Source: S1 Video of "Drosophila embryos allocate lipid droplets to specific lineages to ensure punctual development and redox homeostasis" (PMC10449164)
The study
The authors compare wild-type Drosophila embryos with embryos lacking proteins found on lipid droplets (fat-storage organelles), and examine where the droplets are and what this means for later development.

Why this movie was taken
It is the wild-type (Oregon R) reference for matching movies of two mutants, Jabba and klar. A living Stage 5 embryo (cellularization) was injected with BODIPY 493/503, which labels lipid droplets, and SPY-tubulin, which labels microtubules. The colours are not stated; from the frames, magenta fibres appear to be microtubules and yellow-orange spots lipid droplets. It is a single confocal view of the embryo edge, with about 5 blastoderm nuclei (not labelled) across the field. The apical side and eggshell are towards the top; the basal side and presumptive yolk cell are towards the bottom. One frame every 2 s, 61 frames, about 2 min. The scale bar is probably 5 µm, as in the paper's stills from this movie.

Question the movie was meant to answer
Where are lipid droplets in a wild-type embryo at this stage, and how, if at all, do their positions change over time relative to the microtubules?

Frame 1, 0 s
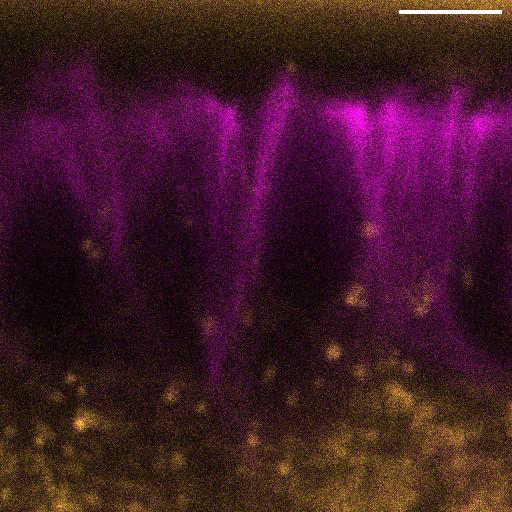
The embryo is a syncytium becoming an epithelium: membrane grows inward between the cortical nuclei and will separate the new cells from the yolk cell below. In Drosophila blastoderms, centrosomes sit apical to each nucleus and send microtubules down around it as an inverted basket, minus ends apical and plus ends basal. Lipid droplets, maternal stores of triglyceride and sterol esters, ride these tracks in both directions, with kinesin-1 driving them basally and dynein apically. Klar regulates this transport, while Jabba is a droplet-coat protein known for anchoring histones. The balance of motor travel decides how much lipid lies near the future cells and how much near the yolk.

Here SPY-tubulin is brightest in apical foci, probably near centrosomes, and its bundles run basally along the flanks of elongated dark areas that are presumably nuclei. Most BODIPY-labelled droplets lie beneath the nuclei, around and below the basal ends of the bundles, while a few lie higher, on or beside microtubules between nuclei. This fits the basal accumulation known for wild-type cellularization. The hazier basal BODIPY signal may be out-of-focus droplets or yolk material. One frame cannot show which droplets are moving; the 2 s sampling should reveal whether this basal population exchanges with the tracks above.

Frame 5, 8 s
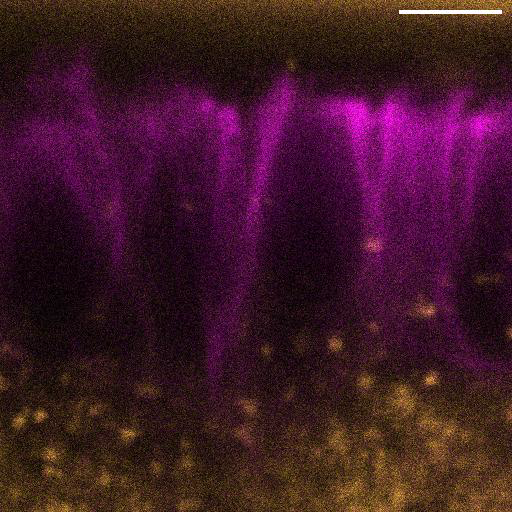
Droplets near the nuclei are moving in separate runs along standing microtubules, with the larger runs basal and a weaker apical traffic already present. A close pair of droplets in the gap between the two leftmost nuclei stays put for about 2 s, then travels basally nearly 3 µm, dimming as if leaving the focal plane. The bright droplet on the bundle right of the central nucleus barely moves at first, then descends about 0.7 µm, mostly in the last 4 s. The cluster just below it breaks up, its brightest droplet curving beneath the central nucleus. Pauses followed by runs of roughly 0.5–0.7 µm/s fit motor transport, probably kinesin-1 toward plus ends, while the bundles hold their arrangement.

Going the other way, a faint droplet over the nucleus left of the central one climbs about 1 µm after 2 s, probably drawn by dynein. Opposite directions at neighbouring nuclei argue against bulk flow. Beneath the nuclei, droplets shift so much between frames that most cannot be followed individually, though a few hold their places. The record is too short to establish net flux.

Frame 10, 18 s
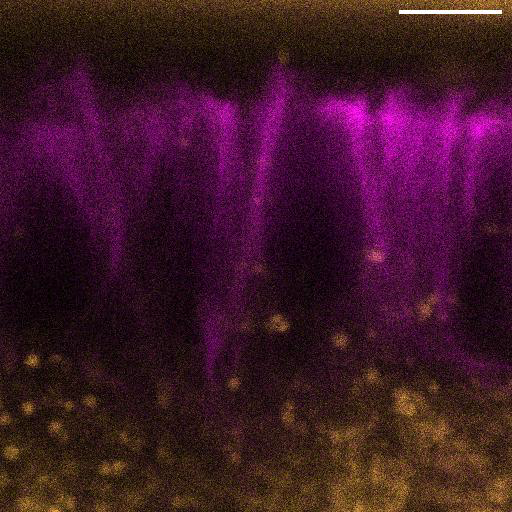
Apical runs are now longer, completing the two-way traffic expected when dynein and kinesin-1 share the same cargo. The faint droplet that had begun to climb the nucleus just left of the central one covers about another 3 µm in 10 s. A faint pair over the rightmost nucleus rises about 2 µm by 12 s, then largely stalls. Both overlie dark nuclear areas, so they probably follow basket microtubules slightly out of focus. On the central nucleus's left flank, a droplet seems to climb nearly 2 µm after 14 s, though its identity between frames is less certain.

The bright droplet on the opposite flank creeps only 0.5 µm basally, and a dimmer one on the left bundle stays put. Neighbours thus run, reverse or pause independently along steady bundles, which argues against bulk flow.

Beneath the central nucleus, two droplets come together by 18 s, but contact or overlap need not mean fusion. Most droplets remain basal, so these apical runs show exchange, not a net apical shift.

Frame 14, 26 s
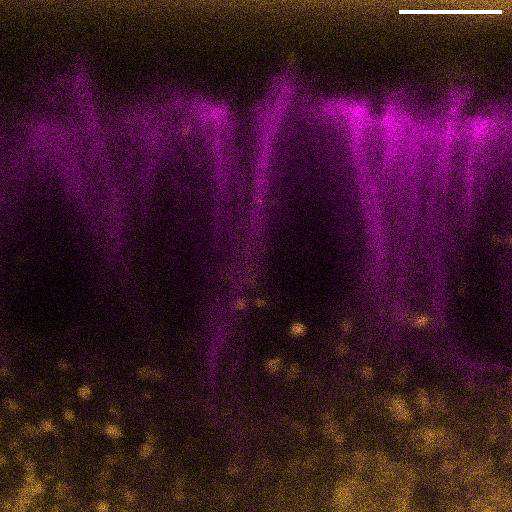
The clearest event is the long-paused droplet on the central nucleus's right flank switching into a fast basal run, probably driven by kinesin-1. It covers about 0.5, 1 and then 1.5 µm in successive 2 s steps, following a curve beneath the nucleus to join a droplet that stays nearly still, and both then dim, probably leaving focus. A second droplet on the opposite flank descends roughly 1.5 µm, so basal travel occurs on both sides of the same nucleus.

The two touching droplets beneath this nucleus had not fused by 18 s: they rise about 1 µm by 20 s, reappear as two, then turn back basally and overlap again by 26 s. Moving together through a reversal suggests, but does not prove, that they are linked.

The climber over the neighbouring nucleus gains only about another 0.5 µm, then stalls below the apical microtubule focus. The bundles barely change, so motor activity on the droplets, rather than track rearrangement, probably sets these switches.

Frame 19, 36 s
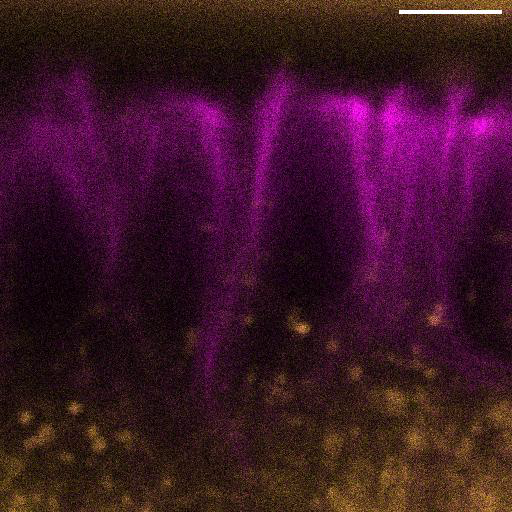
Dynein and kinesin-1 probably keep exchanging droplets across the nuclear layer. The faint climber stalled over the neighbouring nucleus now reverses: it drops about 0.7 µm by 28 s and, if the later sightings are the same droplet, about 4.5 µm by 36 s. On the central nucleus's right flank, where the long-paused droplet ran down, a faint droplet now appears to rise about 1 µm between 34 and 36 s.

Transport also runs sideways beneath this nucleus. Two dim droplets, probably the pair that dimmed earlier, brighten by 30 s, supporting a focus change. One then crosses about 2 µm and overlaps the bright droplets by 34 s, while its partner barely moves. The bright spot resolves into two at 32 and 36 s, so there is no evidence of fusion.

Beneath the leftmost nuclei, several droplets shift basally between 26 and 30 s, but by unequal amounts, from about 0.2 to 1 µm. Slight local cytoplasmic drift may contribute, but it cannot account for all of the movement. Microtubule bundles change little, and most droplets remain basal.

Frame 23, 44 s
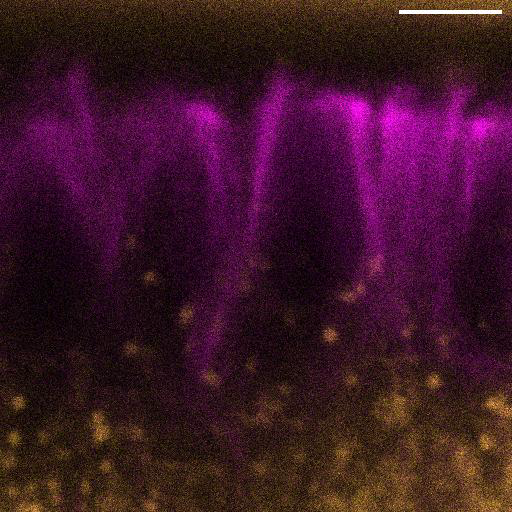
Apical transport, probably by dynein, is now the most obvious movement. The longest run is by a droplet near the second nucleus from the left, which climbs roughly 4 µm between 38 and 44 s, about 0.7 µm/s if its identity holds. Another rises nearly 2 µm after 40 s to the basal end of the central nucleus's left bundle.

Two bright droplets beneath the central nucleus move together toward the bundle on its right flank. They cover about 3 µm in 8 s, in steps of roughly 0.6–0.9 µm per 2 s, but much of this is sideways along the underside of the nucleus and only about 1.5 µm is apical. Their path lies within about 1 µm of the end of the long-paused droplet's basal route, so this flank evidently carries traffic both ways. They are resolved as two throughout 38–44 s, which favours co-travelling or linked droplets over fusion. A third is left behind and dims; since three overlapped at 34 s, these may not be the two that met earlier.

The pair near the rightmost nucleus instead creeps about 1 µm basally, and others barely move, arguing against bulk flow. The bundles largely persist and most droplets stay basal.

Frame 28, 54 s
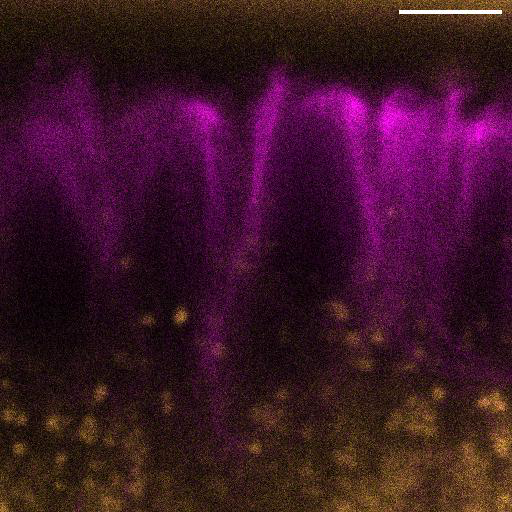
Droplets keep switching direction individually on shared routes, as expected if each balances kinesin-1 against dynein. The co-travelling pair on the central nucleus's right flank edges apically until 48 s, then turns back, descending about 1.2 µm by 54 s. A second joint reversal strengthens the case for linkage. The bright droplet below follows the same pattern, climbing about 1.5 µm toward the pair by 50 s, then dropping a similar distance in only 4 s. Higher on this flank, a dim droplet appears to climb about 2.5 µm throughout, so local drift does not explain the reversals.

Over the second nucleus from the left, a droplet makes a fast basal run, mostly about 1.7 µm between 48 and 50 s, then largely stalls beside a nearly stationary one.

Left of the central nucleus, a droplet on the bundle rises about 2 µm, then slips back. This bundle's basal part shifts sideways by only about 0.5 µm, so the tracks flex a little while the basket persists. Most droplets remain basal.

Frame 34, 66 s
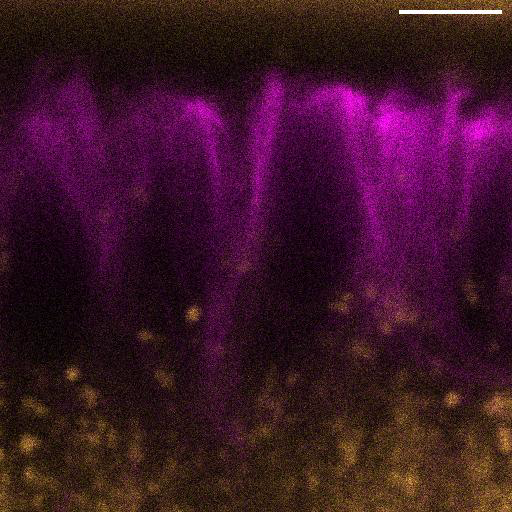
Droplets at the second nucleus from the left now pass one another in opposite directions, so motor activity is being set on each droplet rather than shared across the area. The droplet that stalled after its fast basal run resumes descending, covering about 2.3 µm by 62 s. Another rises roughly 1 µm, and the two lie side by side at 58 s. Their bright neighbour barely moves.

Higher on the same nucleus, a faint droplet pauses until 58 s, then climbs over 3 µm, about 2 µm of it between 60 and 62 s, before slowing. This pause, run and slowing probably reflects dynein engagement. Near the rightmost nucleus a droplet rises nearly 2 µm, while several droplets gather at the basal end of the central nucleus's right bundle.

Beneath the leftmost nucleus, a droplet brightens at 62 s, probably entering focus. The microtubule basket persists and most droplets remain basal, so these apical runs still do not establish a net apical shift.

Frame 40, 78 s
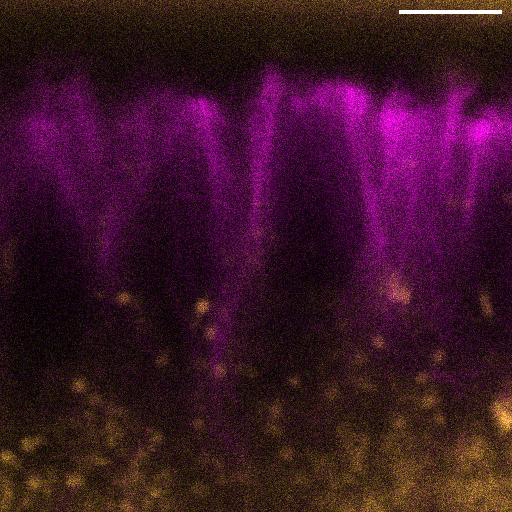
Droplets are lingering where the basket opens basally as others run and reverse nearby, so each probably keeps renegotiating its kinesin-1/dynein balance. The droplets gathered at the basal end of the central nucleus's right bundle draw into a tight cluster by 70 s, which holds until a slight rise at the end. They may be tethered there, or just paused with motors balanced; the blur cannot show fusion. Just below, one droplet descends about 1 µm between 72 and 76 s, then turns back about 0.5 µm. Another pair slips sideways beneath the nucleus and dims.

Over the second nucleus from the left, a droplet climbs nearly 3 µm by 72 s, over half of it between 68 and 70 s, loses about 1.5 µm by 76 s, then edges up. Its bright neighbour barely moves. On the central nucleus's left bundle, a droplet appears to climb about 2 µm after 72 s, and another appears above it at 78 s, origin unclear.

The microtubule basket persists, and most droplets remain basal.

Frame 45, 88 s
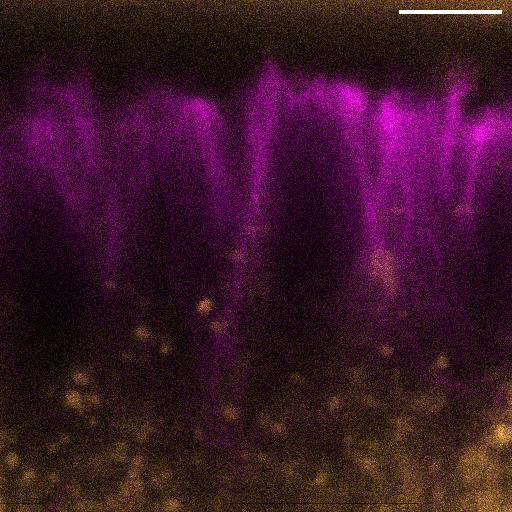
Kinesin-1 and dynein probably now dominate on different droplets along the same microtubules. On the central nucleus's left bundle, a droplet that appears at 80 s climbs about 1.5 µm by 86 s, then nearly stops. Farther down, another holds still until 80 s, then descends about 2 µm in uneven steps. Between them, the bright neighbour hardly moves throughout, so cytoplasmic flow cannot explain this divergence.

In the gap between the two leftmost nuclei, two droplets lie close together at 82 s. One then runs basally and sideways about 2.5 µm, mostly after 84 s, while a faint one stays near the gap.

The cluster at the basal end of the central nucleus's right bundle stretches along the bundle by 80 s, and its hazy signal then edges about 1 µm apically. This weakens rigid tethering and fits slow, uncoordinated apical transport, though defocus also blurs it. The basket persists and most droplets remain basal, so these exchanges still show no net shift.

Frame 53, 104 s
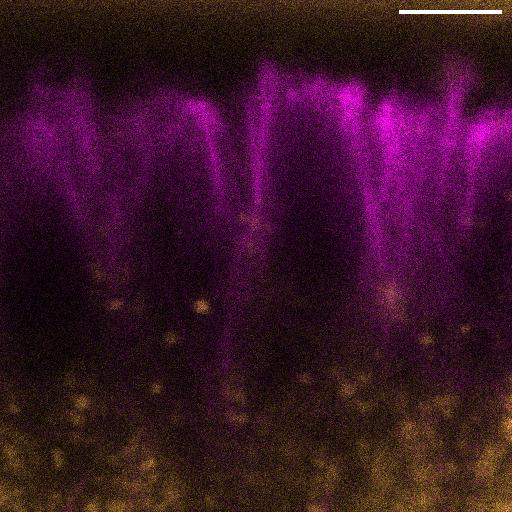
Droplets on neighbouring tracks are still reversing independently, probably as dynein and kinesin-1 trade control. In the gap between the two leftmost nuclei, if its identity holds, one droplet climbs about 3 µm by 98 s, mostly between 90 and 96 s, then drops about 1.7 µm by 102 s. A nearby droplet drifts only slightly. Beside the rightmost nucleus, a droplet slips about 1.8 µm basally between 90 and 94 s and fades; a droplet, perhaps the same one, then climbs about 2.4 µm over an overlapping stretch between 100 and 104 s.

The hazy cluster on the central nucleus's right bundle holds until 96 s, then descends about 1.3 µm, undoing its earlier apical creep. Beneath it, two droplets rise roughly 1 µm between 98 and 102 s, so opposite movements within a few µm rule out drift as the sole cause. A third, which had moved basally and sideways toward them, turns slightly back and is lost after 100 s.

On the left bundle, a droplet rises about 1.5 µm to join another by 94 s, and both then stall. The basket persists and most droplets remain basal.

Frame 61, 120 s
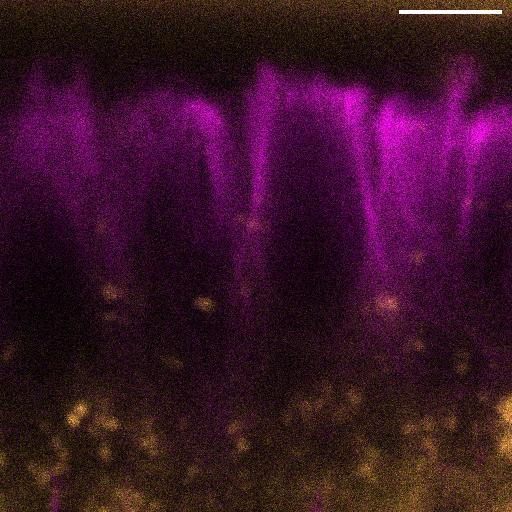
Kinesin-1 and dynein probably still drive opposing runs as the movie ends. The clearest comes late, among the dense microtubules between the central and rightmost nuclei: if its identity holds, a droplet climbs about 3 µm between 114 and 118 s, then slips back about 0.7 µm. At about 0.8 µm/s, this fits a dynein run followed by reversal.

Beneath the second nucleus from the left, one droplet rises about 1 µm by 106 s, falls back by 108 s, then climbs again by 114 s before becoming indistinct. Its neighbour descends about 1.3 µm, mostly between 110 and 114 s, while the bright droplet above merely jitters, so shared flow is unlikely. In the leftmost gap, two droplets converge by 110 s and reappear about 1 µm apart by 112 s, so contact was not lasting fusion. Near the rightmost nucleus, a droplet slips basally about 0.8 µm by 118 s.

The central nucleus's left bundle loses its basal stretch after 116 s; bending out of focus or shortening could explain this. Two short tubulin patches brighten deep in the yolkward cytoplasm from about 108 s, too near the edge of view to identify. Over two minutes, most droplets remain basal while a minority shuttle along the nuclei, with no clear net shift.

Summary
The cellularizing embryo distributes its maternal fat along a microtubule basket around each cortical nucleus. In Drosophila blastoderms, minus ends lie apical and plus ends basal, so kinesin-1 carries droplets toward the yolk and dynein carries them apically. Most BODIPY-labelled droplets stay beneath the nuclei from 0 to 120 s, while a minority shuttle along the flanks. The largest early runs go basally (0–8 s), but one faint droplet is already climbing and covers about 4 µm by 18 s. A long-paused droplet runs basally at 20–26 s. At 36–44 s a pair moves about 3 µm along the underside of the same nucleus onto that flank, about 1.5 µm of it apical, and turns back by 54 s. Droplets pass in opposite directions near the second nucleus from the left at 54–66 s, and neighbours diverge on one bundle at 78–88 s. Independent runs, pauses and reversals continue to the end, including a climb of about 3 µm at 114–118 s. The basket persists, although some bundles flex or leave focus, so motor switching on individual droplets, rather than track rebuilding or bulk flow, best explains the traffic.

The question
The movie answers the question partly. Location is clear: most droplets lie basal to the nuclei, with a few on or beside microtubules between and over them (0, 54 and 120 s). Motion is also clear: individual droplets move both ways along the bundles, with pauses and reversals (20–26, 36–54 and 78–88 s). I see no net shift in two minutes: the number beside the nuclei shows no steady trend, and sizeable basal and apical steps there are about equally common. Crowding beneath the nuclei, focus changes and uncertain identities still prevent a true flux measurement. A net basal shift is known for cellularization (PMC3051913, PMC2582182), so this embryo may have largely completed it, or two minutes may be too short to see it. The movie does not show which motors act. In the companion movies, one embryo each and with unequal droplet numbers, 2 s steps over 1 µm beside the nuclei make up about 2% of the total in klar and 14% in Jabba, against 15% here. This suggests that Klar loss, more than Jabba loss, weakens the runs. The movie also cannot show how the basal accumulation arises or its later importance.

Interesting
First, two droplets beneath the central nucleus travel and reverse together between 18 and 26 s, and a pair does so again between 36 and 54 s. They could be physically linked or share a track. I am moderately confident of the co-travel, less so of linkage, because three droplets overlap at 34 s and the two pairs may differ. Faster volumetric imaging and comparing pair separation with chance encounters would test this.

Second, droplet signal gathers at the basal end of the central nucleus's right bundle from about 70 s, shifts 1–1.5 µm each way, and remains there at 120 s. This could be a transport bottleneck or a capture site near the ingrowing membrane. Confidence is low to moderate, since membership may turn over. A membrane marker plus droplet tracking or local photobleaching would help.

Third, two short SPY-tubulin patches emerge deep in the yolkward cytoplasm from about 108 s and brighten to 120 s, at the deepest edge of view. They might be yolk microtubules that carry droplets farther, or structures entering focus. Confidence is low. Deeper z-stacks with plus-end (EB1) and nuclear markers would distinguish these.

